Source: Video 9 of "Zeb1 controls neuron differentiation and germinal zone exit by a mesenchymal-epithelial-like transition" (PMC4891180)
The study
The authors work with mouse cerebellar granule neuron progenitors and the granule neurons (CGNs) they become. They raise or lower Zeb1, a factor known for regulating epithelial polarity, and examine differentiation, neurite extension, migration and cell adhesion.

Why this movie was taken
It belongs to a set of time-lapse films of cell-cell adhesion in dissociated culture: control cells, Zeb1-overexpressing cells (this movie), and Zeb1-overexpressing cells that also express one added gene. CGNs purified from postnatal day 7 mouse cerebellum were nucleofected with expression vectors and imaged live by spinning disk confocal microscopy. Green is JAM-C-pHluorin, an adhesion receptor marking adhesions; red is H2B-mCherry, marking nuclei. Single panel. The printed clock (hours:minutes:seconds) runs from 00:12:32 to 01:42:26 over 46 frames, about 2 min apart on average. Scale bar 10 µm. The condition is not printed in the frames; it is taken from the caption and file order.

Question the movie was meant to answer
In CGNs overexpressing Zeb1, where is the JAM-C adhesion signal, how much contact is there between cells, and does this change over time?

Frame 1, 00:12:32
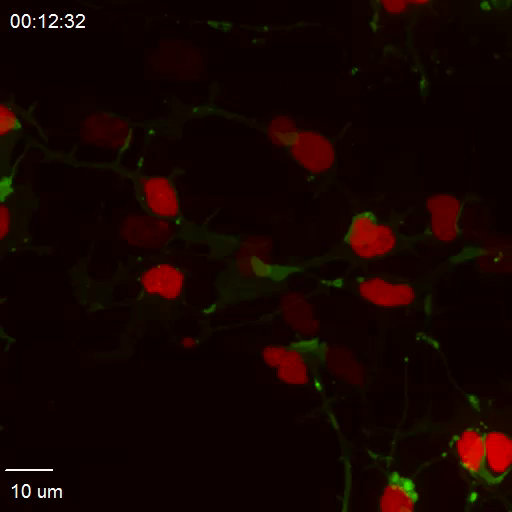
Granule neuron progenitors divide in a germinal zone at the surface of the postnatal cerebellum, then leave the cell cycle, extend neurites and migrate inward. In other work JAM-C, which interacts with the polarity protein Pard3, is needed for the move out of the germinal zone (PMC5646344). JAM-C sits in the plasma membrane and binds JAM-C on a neighbour. pHluorin is quenched in acidic compartments, so JAM-C-pHluorin mainly reports receptor at the cell surface, and H2B-mCherry locates each nucleus. In epithelia, Zeb1 represses adhesion and polarity genes; the test here is whether excess Zeb1 likewise keeps neurons from building or holding JAM-C contacts.

At the start, these neurons are loosely associated. Most labelled nuclei stand apart, joined at most by thin neurites, and JAM-C is scattered as puncta and short patches along processes, at a neurite tip and in caps beside some nuclei. Contact is not absent: one closely apposed pair carries a thin JAM-C line between its nuclei and more along its underside, probably a true adhesion, and the overlapping pair at the upper centre has dimmer JAM-C-bearing membrane at its overlap. A soma near the close pair bears a cluster of bright rounded JAM-C bodies, which could be surface blebs or receptor in poorly acidified vesicles. Untransfected neighbours would be invisible, so some isolated patches may mark contacts with unlabelled cells.

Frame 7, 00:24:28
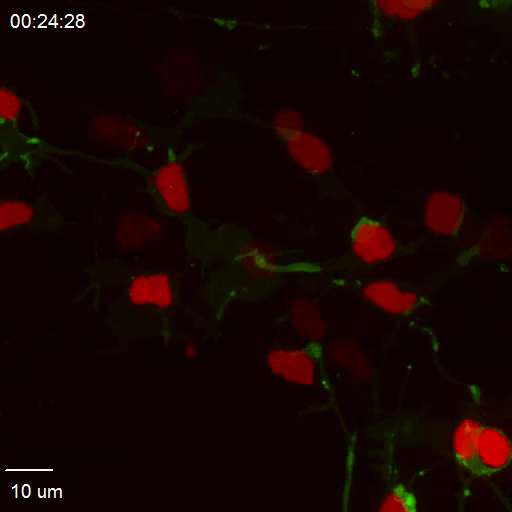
These neurons stay motile and rearrange their adhesions within minutes without gathering into a tighter group. Somata shift only a few micrometres and their nuclei bend, elongate or round up, probably under actomyosin and microtubule forces. JAM-C changes faster. The large patch between the two cells at the left edge persists for about eight minutes, then is reduced to a spot at the limit of view, so it may have dispersed or slipped out of the field; JAM-C meanwhile gathers on the upper cell's neurite base and on short branches. A nearby side branch keeps its place beside a faint nucleus while its JAM-C strip condenses to a punctum there. Elsewhere a broad patch narrows into a band, and a cap beside one soma condenses to a spot at its neurite base.

This looks like redistribution and turnover of small contacts, though internalisation into acidic vesicles would also dim pHluorin. The close pair keeps JAM-C along its underside; the line between its nuclei is no longer distinct, but their overlap could hide it. So Zeb1-overexpressing cells can hold some contacts.

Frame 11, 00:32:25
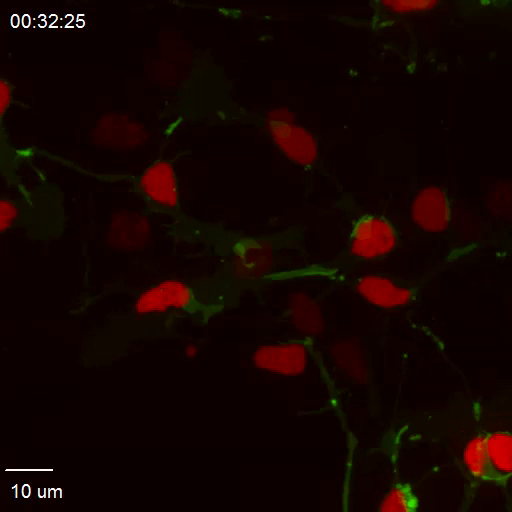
These neurons keep exploring and remodelling contacts without drawing together. The lower-left soma shows this most clearly. Earlier, a thin JAM-C strip lay off its inner side, at the edge of dim membrane spread below the central cells. Within about four minutes that strip broadens and reaches the soma, while the nucleus flattens, bends and pushes up against it. This is probably a new contact between the soma and that spread membrane, although a protrusion from the soma itself could look the same. Below the centre, a JAM-C spot moves about 4 µm down a neurite away from its soma, probably by transport or membrane flow, while the longer distal strip shrinks. Above the lower-edge soma, JAM-C first fills a broad ending, then resolves into narrow strips along small branches, as a growth cone switching from spreading to branching might do.

Some contacts endure. The close pair keeps its underside JAM-C, and signal is again visible at the boundary between its nuclei, so that contact was probably hidden earlier rather than lost. The neurite ending above the pair stays beside it as the pair shifts.

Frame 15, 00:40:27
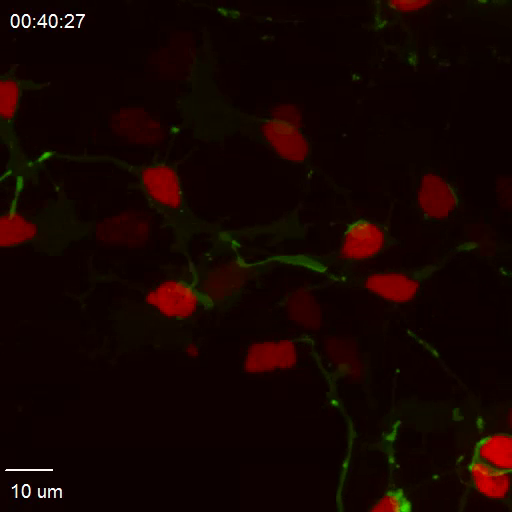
These neurons reorganise existing contacts more than they gain new ones, and the close pair shows that a JAM-C contact can survive large cell movement. Its two nuclei swing from side by side to one above the other, yet JAM-C stays at their boundary and becomes a clear line between them, with more along the upper cell's flank. The receptors probably stay engaged, or re-engage quickly, as the cells roll around each other.

At the left edge, JAM-C concentrates into a strip on a branch from the upper cell that now meets the lower soma, probably a renewed contact between these two cells. Near the centre, a faint nucleus moves about 8 µm away, mostly in the last four minutes. The hooked JAM-C patch beside it thins into a strand continuous with the central band, as membrane under tension might.

Other adhesive membrane is transient: the JAM-C patch against the lower-left soma shrinks to a stub as its nucleus rounds up, leaving a thin process toward the cell above.

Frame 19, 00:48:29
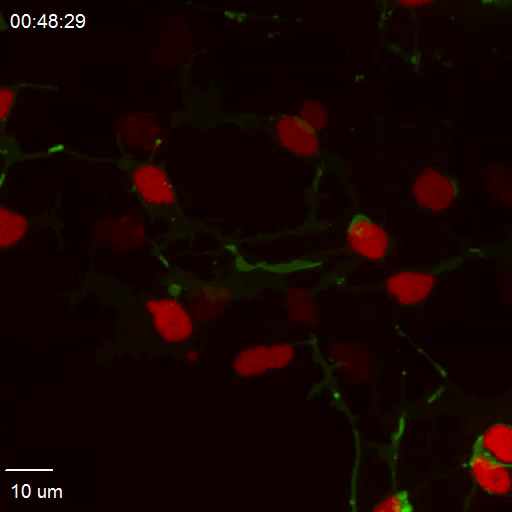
These neurons keep trading adhesive sites, with one probable new contact balanced by one loosening. A faint process from the neurite of the cell left of the centre extends up to JAM-C puncta below the upper central cell. The span forms within about four minutes, and the puncta then spread into a strip about 5 µm long. That order suggests contact first and receptor recruitment afterward, though sliding along an existing membrane could look similar.

The soma lower left of the centre does the opposite. JAM-C at its neurite base spreads into a sheet, then rounds into a small body as the nucleus withdraws about 4 µm, probably because that membrane lost its attachment or retracted.

The central band's stretched strand thickens again while the band persists, as expected if tension eased. The close pair still holds JAM-C at its boundary, now with a broader patch on its outer flank. Overall, somata remain scattered: the cells still touch and renew contacts, but do not gather.

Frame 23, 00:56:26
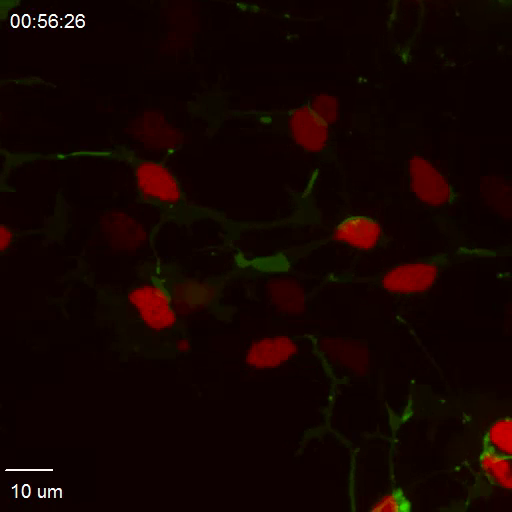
These neurons strengthen some contacts while compacting or losing JAM-C elsewhere. The clearest gain is on the neurite between the left-edge cells and the cell left of the centre: a JAM-C patch about 3 µm long lengthens steadily to about 11 µm. Zippering along an apposed process could produce this, although stretching or spreading of existing receptor could too. Meanwhile the central band shortens from about 18 to 11 µm and thickens, as membrane would if its far end retracted.

The lower-left soma corrects my reading of a lost attachment: its rounded JAM-C body spreads again within two minutes, and the nucleus moves back against it. A JAM-C-tipped process from the cell above now reaches this membrane, so the loosening was temporary.

The strip below the upper central cell persists and straightens, supporting a real contact, and the close pair keeps its boundary line. JAM-C adhesions can therefore grow and last here, yet the somata remain scattered.

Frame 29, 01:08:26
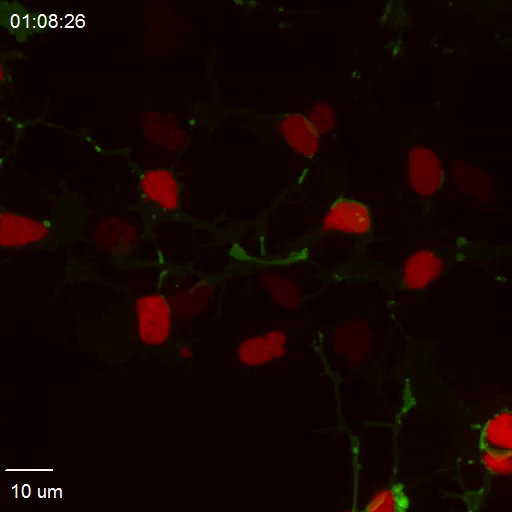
These neurons shorten and rebuild JAM-C contacts within minutes, even as one soma moves toward the group. The long strip on the left neurite, which I read as a strengthening contact, shrinks steadily from about 11 to 5 µm in six minutes, then breaks into puncta. Its growth was therefore reversible; unzipping, receptor dispersal or endocytosis could explain the loss.

Near the centre, the strip below the upper cell compacts to a spot by 01:00, then lengthens again. A second JAM-C spot appears lower on the thin process beneath it and becomes a short strip reaching the central band. That band stretches from about 11 to 16 µm and thins, probably under tension.

The left-edge nucleus advances about 8 µm, mostly in the first eight minutes, while a broad, dim lamella spreads ahead of it; the nucleus tapers toward a JAM-C spot at the lamella's base. This resembles nuclear movement into a leading process, though the spot has no visible partner. The close pair keeps its boundary line, so contact stability differs greatly between sites.

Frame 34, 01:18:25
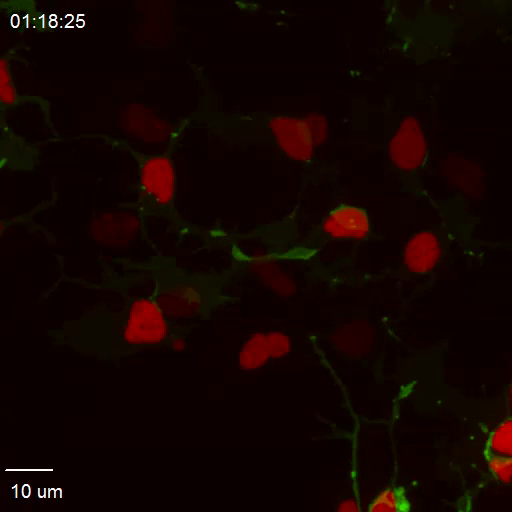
These neurons slide and redistribute JAM-C without gaining lasting contact overall. The strip below the upper central cell moves about 8 µm away from that soma toward the central band, shrinking to a faint spot while dim membrane broadens beneath it. Its partner may be carrying it along, or a retracting process may be pulling it, with some receptor dispersed or internalised. The short lower strip merges with the band, which smooths and lasts. New JAM-C patches also form on the process toward the cell left of the centre, first broad, then compact.

These gains are offset below that cell, where JAM-C on the link to the lower-left soma fades after about 01:14. The close pair, partly leaving view, keeps both its flank JAM-C and the line between its nuclei, so its soma-soma contact outlasts the changes around it.

The left-edge nucleus slides back about 9 µm as the lamella ahead of it collapses to thin branches, so the advance I likened to leading-process migration was not sustained. Nuclear motility here is reversible, and the somata remain scattered.

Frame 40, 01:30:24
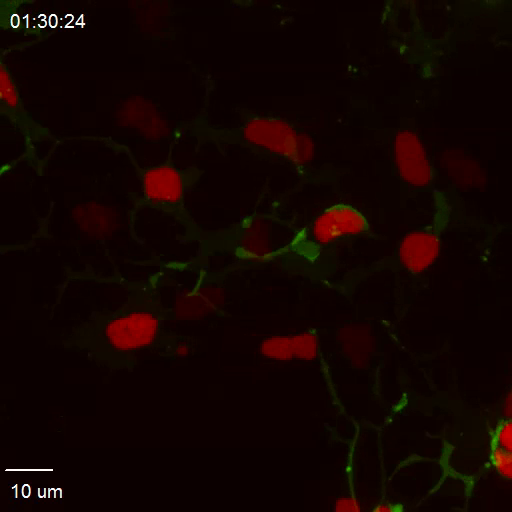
These neurons break up and rebuild their most durable central JAM-C structure, so even a long-lived contact site is flexible. The band parts by 01:22 as a JAM-C sheet opens toward the right central soma, leaving a small spot where its far end lay. The sheet narrows into two lobes, perhaps through membrane retraction and refolding. The spot, probably a remnant of the far end, broadens by 01:26, and by 01:30 a thin strand joins it to the lobes. The nearby faint nucleus moves about 8 µm up into this region, so the strand may be cell-surface membrane or a contact stretched around it.

The link to the lower-left soma regains JAM-C by 01:20, but from about 01:28 the soma moves off and the JAM-C stays behind on small branches, so the link is probably failing again. The paired nucleus below the centre advances about 5 µm to the JAM-C-tipped base of the neurite it lay beside at the start; this is more likely return along its own neurite than contact with a new partner. JAM-C-bearing membrane bridges two right-hand cells, a likelier new contact. Near the close pair, a sheet resolves into branched arms, resembling growth-cone remodelling. The somata remain scattered.

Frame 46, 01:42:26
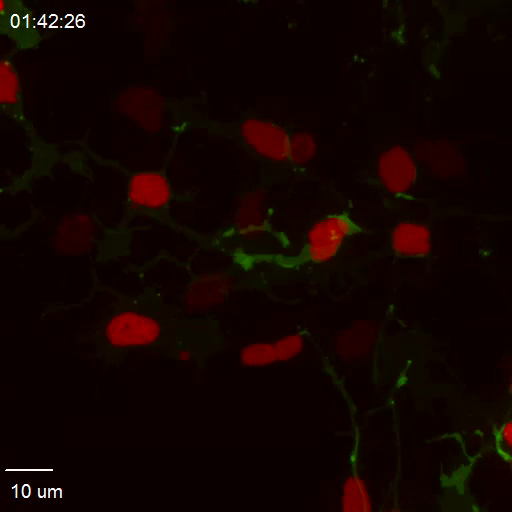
These neurons split one JAM-C structure and lose another link, ending the film still scattered. The central lobes and strand first merge into a thick hook. From about 01:36 it resolves into two parts: a straight process from the right central soma with a broad, JAM-C-rich ending, and a thinner strand beneath the faint nucleus, which moves about 5 µm away. The right soma's nucleus bends and shifts about 4 µm toward its process, probably under cytoskeletal force. Two membranes pulled apart, or one that branched, could explain the split.

The lower-left soma's link fails as predicted: its JAM-C strips shrink to spots, then faint puncta. The two right-hand cells draw about 5 µm closer, centre to centre, yet their JAM-C bridge retreats to a short strip under the upper one, so proximity alone does not keep adhesion. The paired nucleus moves a little farther, then back, and the JAM-C-tipped end of its probable own neurite follows it, as if the two were attached.

Overall, JAM-C sits mostly on neurites and soma edges, in contacts that turn over without gathering the cells. Attributing this to Zeb1 requires the control film.

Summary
Granule neurons use JAM-C on their surfaces to bind neighbours, while cytoskeletal forces move their nuclei and extend or retract their processes. Here the neurons stayed motile and remodelled contacts within minutes, but their somata did not gather from 00:12 to 01:42. JAM-C moved between puncta, strips, sheets and growth-cone-like endings, probably through membrane remodelling, receptor movement and endocytosis.

Stability differed greatly between sites. The close pair rotated from side by side to one above the other between about 00:32 and 00:40, yet kept a JAM-C boundary line until at least 01:22. A strip on the left neurite lengthened from about 3 to 11 µm by 00:56, then shortened and broke into puncta by 01:08. The central band stretched and shortened, parted at 01:22, was rejoined by a strand at 01:30 and split after 01:36. The lower-left soma's link loosened, re-formed by 00:56, faded and relit around 01:20, then failed by 01:42. Somata also reversed: the left-edge nucleus advanced about 8 µm behind a spreading lamella, then slid back about 9 µm by 01:18.

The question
JAM-C lies mainly on neurites, their tips and bases, and soma edges. Contact between labelled cells is limited and mostly through processes; the close pair is the clearest soma-soma adhesion, and the upper central pair also stays together. Contacts change continually, with no net gain: the JAM-C-bright area goes from about 90 to 74 µm², partly as the close pair leaves view.

The control film (Video 8) looks different. With fewer labelled nuclei in view, its JAM-C-bright area averages about 315 µm² against about 124 µm² here, at one display threshold, and its longest continuous JAM-C structure averages about 45 µm against 14 µm. About 39% of its nuclei lie within 2 µm of another, against 21% here. Median nearest-neighbour spacing between nuclei is similar (about 16 µm and 14 µm), so sparse cells alone do not explain the weak JAM-C here. The films with added Pard6a, Pard3a or Chl1 have about 530 to 550 µm² of bright JAM-C. Lower surface JAM-C and shorter contacts therefore fit reduced adhesion with excess Zeb1, and Zeb1 is reported to repress Pard3 and Pard6α in these progenitors (PMC9116468). But each condition is one field, the control was filmed at 02:18 to 03:48, reporter expression and display scaling may differ, and soma-soma contact was not consistently higher in the films with an added gene. The movies support the idea without proving it. Signal away from a visible partner need not be adhesion, and unlabelled neighbours are unseen.

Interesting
1. The right central soma keeps a JAM-C cap throughout the film, although neighbouring JAM-C structures remodel; the cap shifts around the soma as the nucleus turns after 01:30. It could be a polarised membrane domain or contact with an unlabelled cell. Its persistence is fairly certain; its cause is not. A membrane dye marking every cell, with Pard3 and centrosome labels, would distinguish these.

2. The nucleus below the centre looks two-lobed at 00:12, compact at 00:32, two-lobed again by 01:00, and by 01:34 a line divides the lobes. Its projected area, about 55 to 65 µm², exceeds that of most bright single nuclei (about 22 to 47 µm²). It may be two abutting nuclei, in one cell or two, or one nucleus deforming; I am unsure. Three-dimensional imaging with nuclear-envelope and membrane markers would tell.

3. A nucleus enters at the lower edge by 01:14 and advances about 5 µm along a JAM-C-bearing neurite between 01:18 and 01:42. In migrating granule neurons, JAM-C junctions form in the leading process and the soma later passes them (PMC4289176), so this may be nuclear translocation toward an adhesion; the movement is clear, the role of JAM-C a guess. JAM-C knockdown with centrosome tracking would test it.

